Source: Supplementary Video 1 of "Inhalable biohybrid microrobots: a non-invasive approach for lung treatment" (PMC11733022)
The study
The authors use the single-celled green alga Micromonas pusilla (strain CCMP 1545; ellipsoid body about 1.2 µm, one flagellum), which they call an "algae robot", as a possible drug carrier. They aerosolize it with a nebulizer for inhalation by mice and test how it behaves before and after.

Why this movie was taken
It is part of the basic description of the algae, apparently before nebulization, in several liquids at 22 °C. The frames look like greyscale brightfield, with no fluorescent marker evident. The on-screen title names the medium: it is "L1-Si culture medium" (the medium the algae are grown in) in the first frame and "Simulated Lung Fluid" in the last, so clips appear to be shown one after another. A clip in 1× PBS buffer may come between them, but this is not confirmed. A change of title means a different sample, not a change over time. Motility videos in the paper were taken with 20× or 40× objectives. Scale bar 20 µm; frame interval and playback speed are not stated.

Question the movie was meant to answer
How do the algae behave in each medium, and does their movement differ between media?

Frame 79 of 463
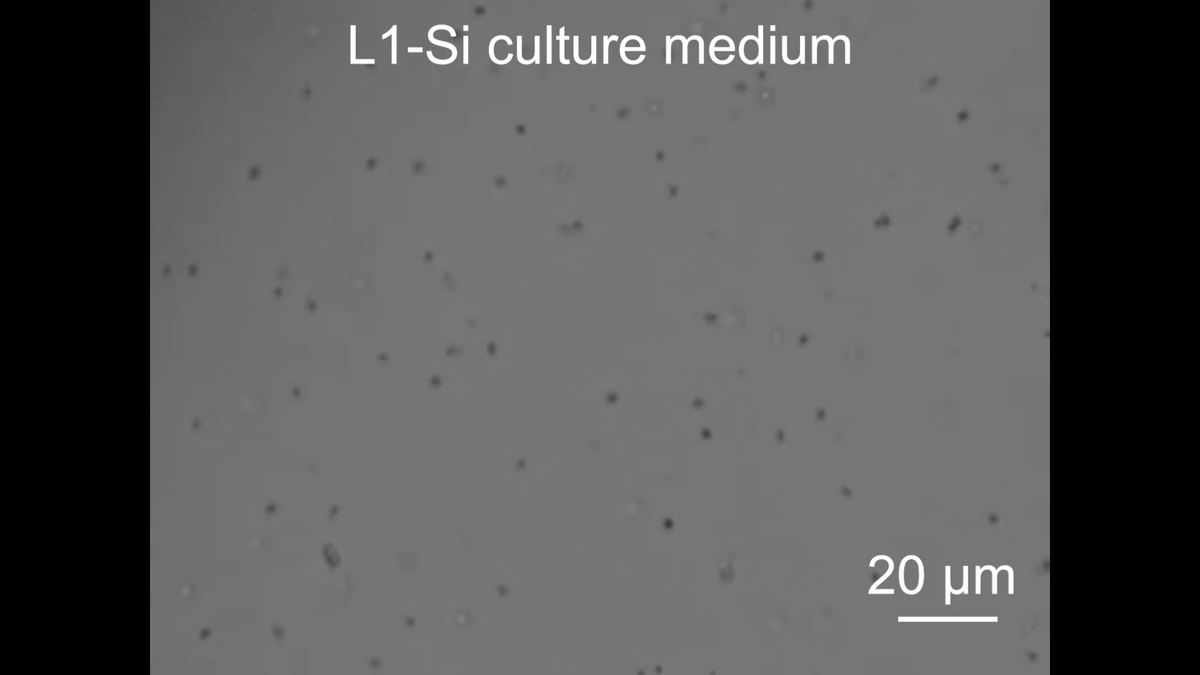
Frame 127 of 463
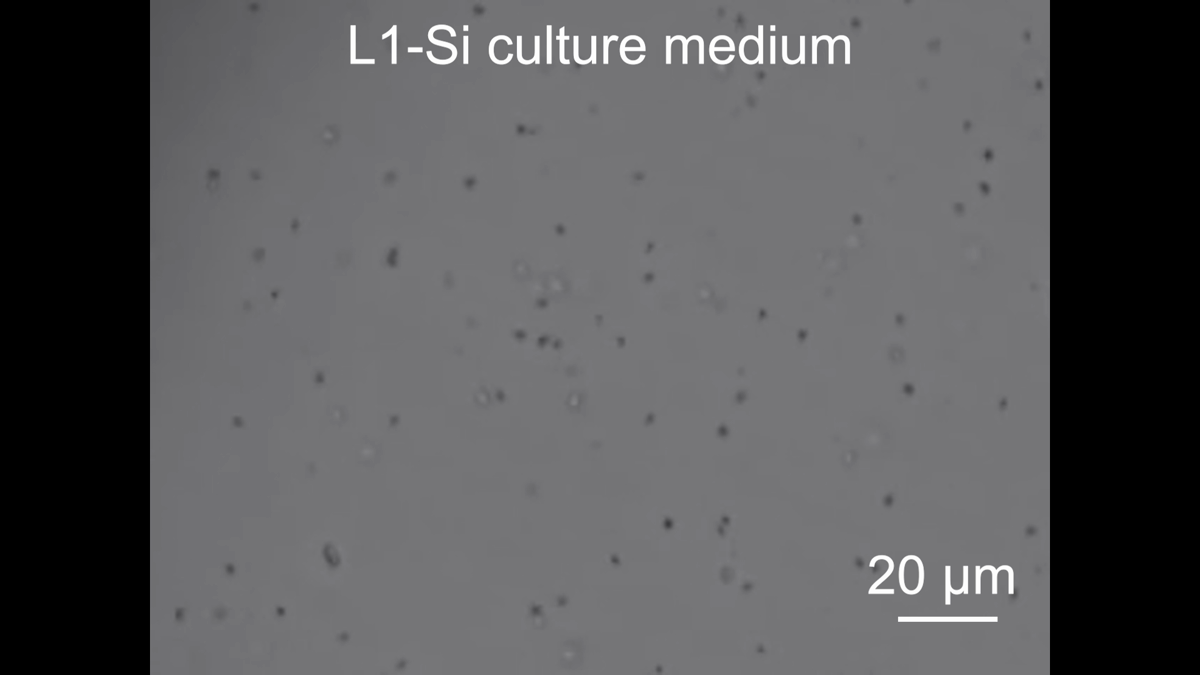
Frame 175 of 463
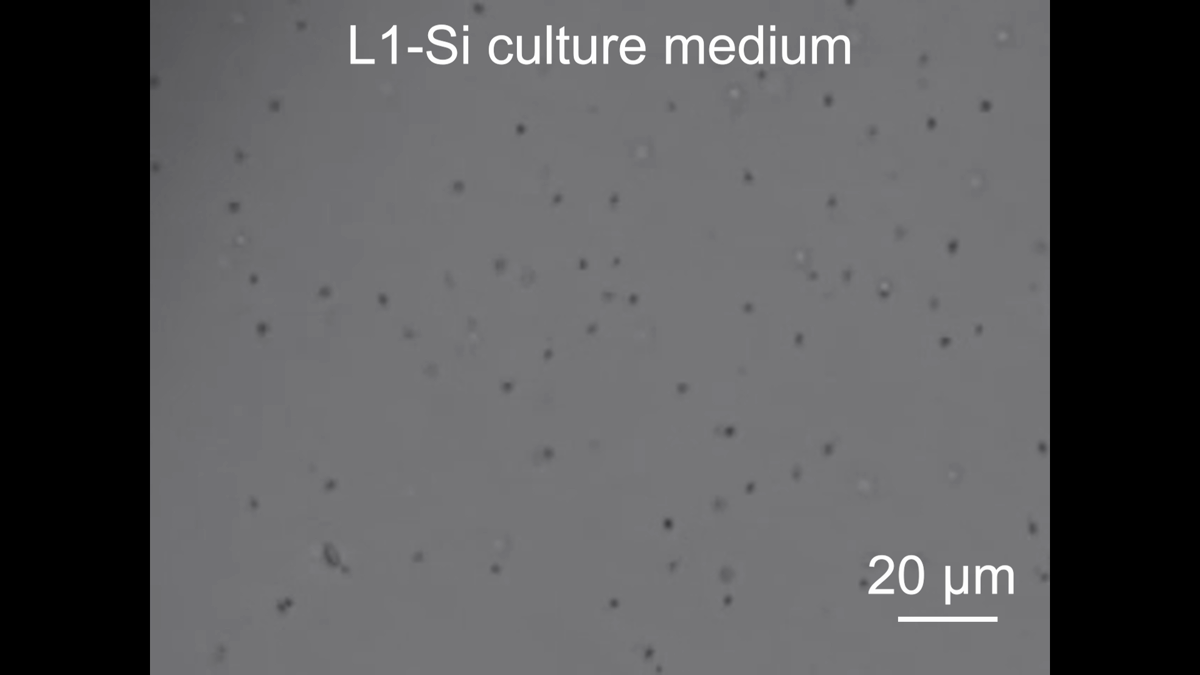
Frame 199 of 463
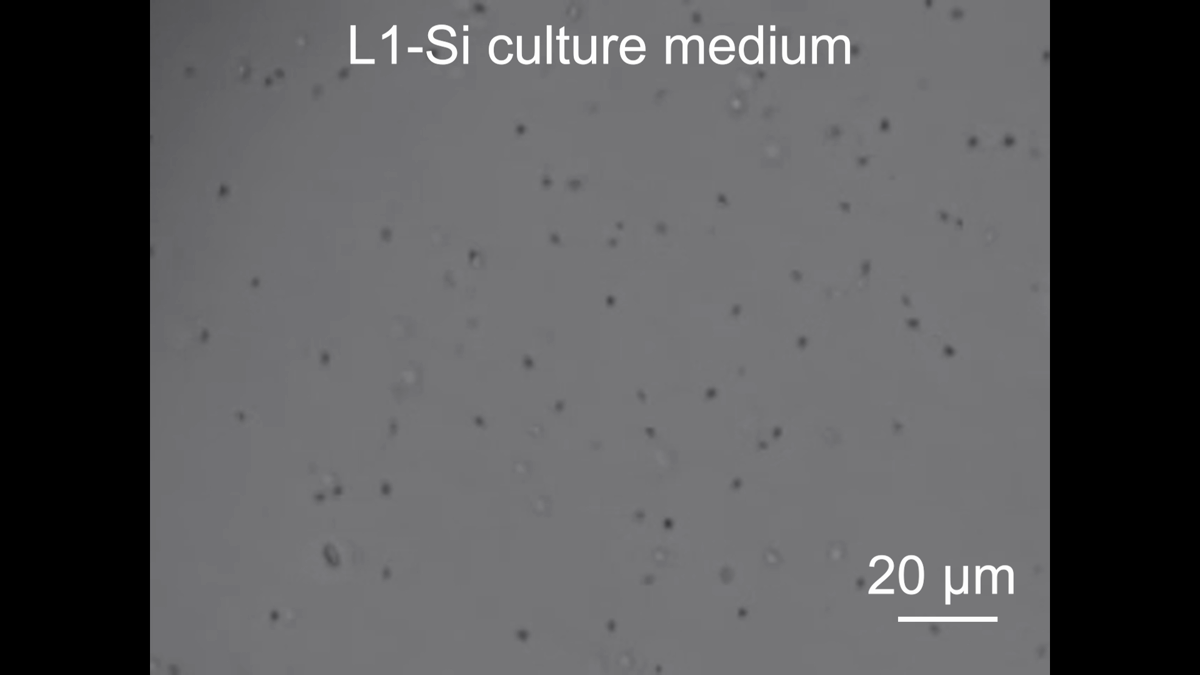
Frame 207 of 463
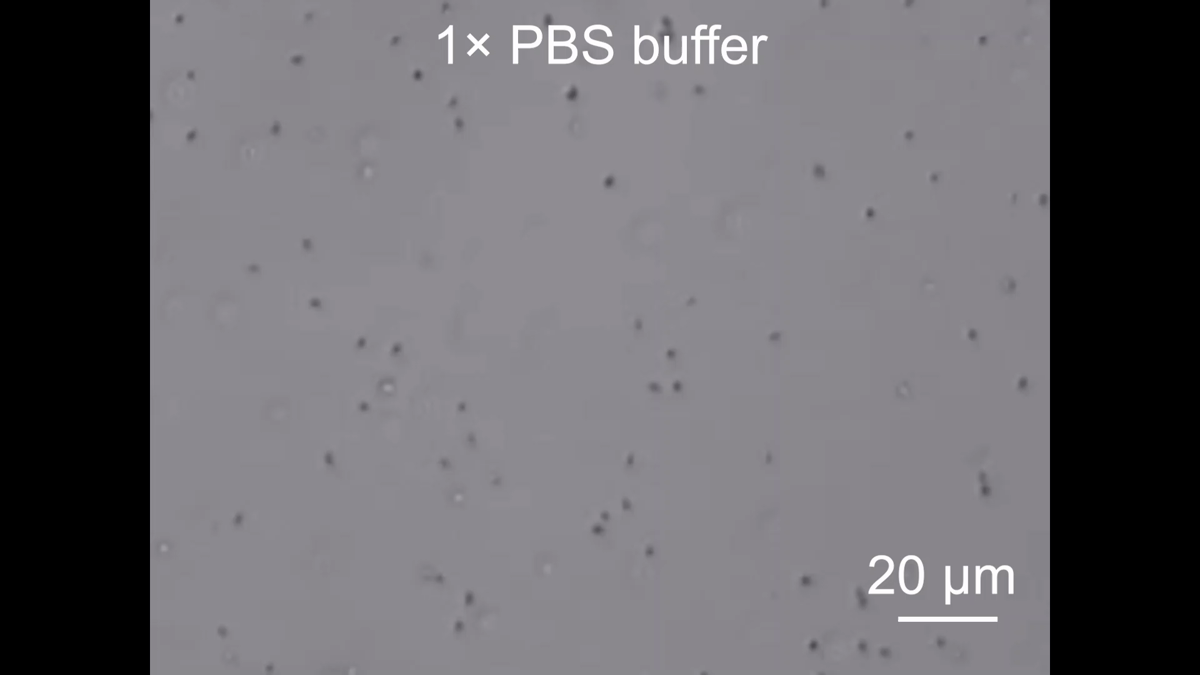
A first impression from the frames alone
Every full circle runs the same way, with no reversals among nearly 250 closed paths. Seen (earlier tracking): all closed paths are clockwise as displayed in all three media. Established: swimmers with a rotating flagellum and counter-rotating body circle with one handedness beside a solid surface, as in E. coli. Inference: Micromonas may do the same with its rotating central-pair extension, and the motor neither reverses nor changes handedness in these fluids. A lopsided flagellar drive is an alternative. The absolute sense could be mirrored by the optics.

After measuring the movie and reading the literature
Tiny algae circle in only one direction
In one film of the alga Micromonas in three liquids, all 582 complete circles wider than about 3 µm ran clockwise on screen, as did all 350 in three more films; a built-in handedness of the swimming drive next to the glass is the likely but untested cause.

What is missing comes first: no film shows both glass surfaces, the height of a cell, the side of view or a beating flagellum. The cause of the circling therefore cannot be tested here, and no calls remain for further checks.

What is seen is simple. Micromonas pusilla, a swimmer about 1.2 µm long, often goes round and round instead of travelling. Of 582 closed loops wider than about 3 µm in Video 1, on 218 tracks in culture medium, PBS and simulated lung fluid, all 582 ran clockwise on screen. Backwards playback reversed every loop, and shuffling left at most one per clip. In ten clips of Videos 4, 5 and 8, covering other samples before and after nebulization and at 37 °C, all 350 large loops on 207 tracks were again clockwise. Two apparently reused clips were left out.

Several measurements limit the claim. A quarter to two fifths of fast tracks are nearly straight, and two of 536 curve clearly the other way. Twenty-five open stretches turn counter-clockwise by more than 60 degrees; many look like stalls or swapped identities, but I could not settle them. In the other movies 25 small counter-clockwise loops appeared, 21 at three fixed spots in Video 8. They fall below a size limit set after they were seen, and one such rotor changed sign with the tracking method. So the one-handedness covers large closed loops, not every turn, and does not show that the motor never reverses.

In all three fluids circling cells are darker and steadier in focus than straight ones, and tracks seem to switch between the modes. This fits cells held beside one surface among others in the bulk. I infer, at about 65%, a chiral drive of fixed sense, as in E. coli, where body and flagella counter-rotate near a wall. A one-sided beat against the glass, as in sperm (abstract), is not excluded. Rotation of the central pair is untested.

The paper's text, supplement and review file, read by keyword, returned no mention of circling. Supplementary Fig. 4, which shows this experiment, and Fig. 2j and Supplementary Fig. 13 draw only open, mostly straight paths, though 155 of 225 fast tracks in lung fluid curve clearly clockwise. For a drug carrier this matters: speed along a circle is not distance covered.

Surface circling is well known. The part that may be new is its handedness in this alga; the opened papers gave only a swimming speed and anatomy for it. The decisive test is to view upper and lower glass from one side: wall-driven circling should reverse.

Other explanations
1. Asymmetric, non-rolling beat with one side always facing the glass, as in sperm: about 25%. For: gives one-handed circles. Against: no measurement here; nothing excludes it.
2. Helical swimming along the optical axis, for instance towards light, seen end-on: about 7%. For: fixed-sense helices are known in green algae (abstract). Against: up to 10 loops per track at nearly steady contrast; same sense in brightfield and fluorescence, which probably light from opposite sides (inference; light path not stated).
3. Fluid swirl or stage motion: <1%. Neighbours go straight while others circle separate centres.
4. Tracking or playback artefact: about 1%. Reversed playback flips every loop; shuffling leaves 0, 1 and 0 loops. Median loop time was 7-22 sampled frames, so large loops are not aliased. Stuck rotors at about 4 frames per turn may be, and their sign is unreadable.
Mirrored display would change the absolute sense, not the one-handedness.

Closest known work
Nearest opened: PMC4438609. E. coli circle CW at solid walls and CCW at a liquid-air interface because body and flagella counter-rotate. Same: one-handed circles near a surface. Differs: bacterium, known wall, known motor. Left as new: the one-handedness in Micromonas, a single-flagellum eukaryote; not the mechanism.
PMC6634970 (opened): lists M. pusilla at 58.5 µm/s from older sources. Same species; the passages returned do not mention circling.
PMC4815162 (opened): CCMP1545 flagellum by electron microscopy; no swimming analysis in the passages returned.
Abstracts only: PMC8249298, sperm with an asymmetric planar beat circle at a water/glass interface; PMC4354980, non-rolling mouse sperm circle and rolling sperm go straight; PMC7617974, Chlamydomonas rolls because of a non-planar beat. Same: curved or chiral eukaryotic swimming. Differ: cell type and flagella; population handedness at a wall not given in these abstracts.
Recalled, not read: Omoto and Witman 1981, one-way central-pair rotation in Micromonas.

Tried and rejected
Opposite-surface test with bright-centred cells: too few tracks, none circling, so no result. Small CCW loops in Videos 4, 5 and 8 (1+1+2+21): none passes the 16 px limit; that limit was chosen after they were seen. The Video 8 rotor at (762, 275) was CCW by one tracking and CW by another, so its sign is not usable. A frame check of a PBS cusp gave no output. Droplet movie not tracked. A search on central-pair rotation was refused, none left. Circling cells moved 7.9, 8.9 and 6.2 px/frame in L1-Si, PBS and SLF, unlike the paper's equal speeds, but frame rates are not stated, so this was not pursued.

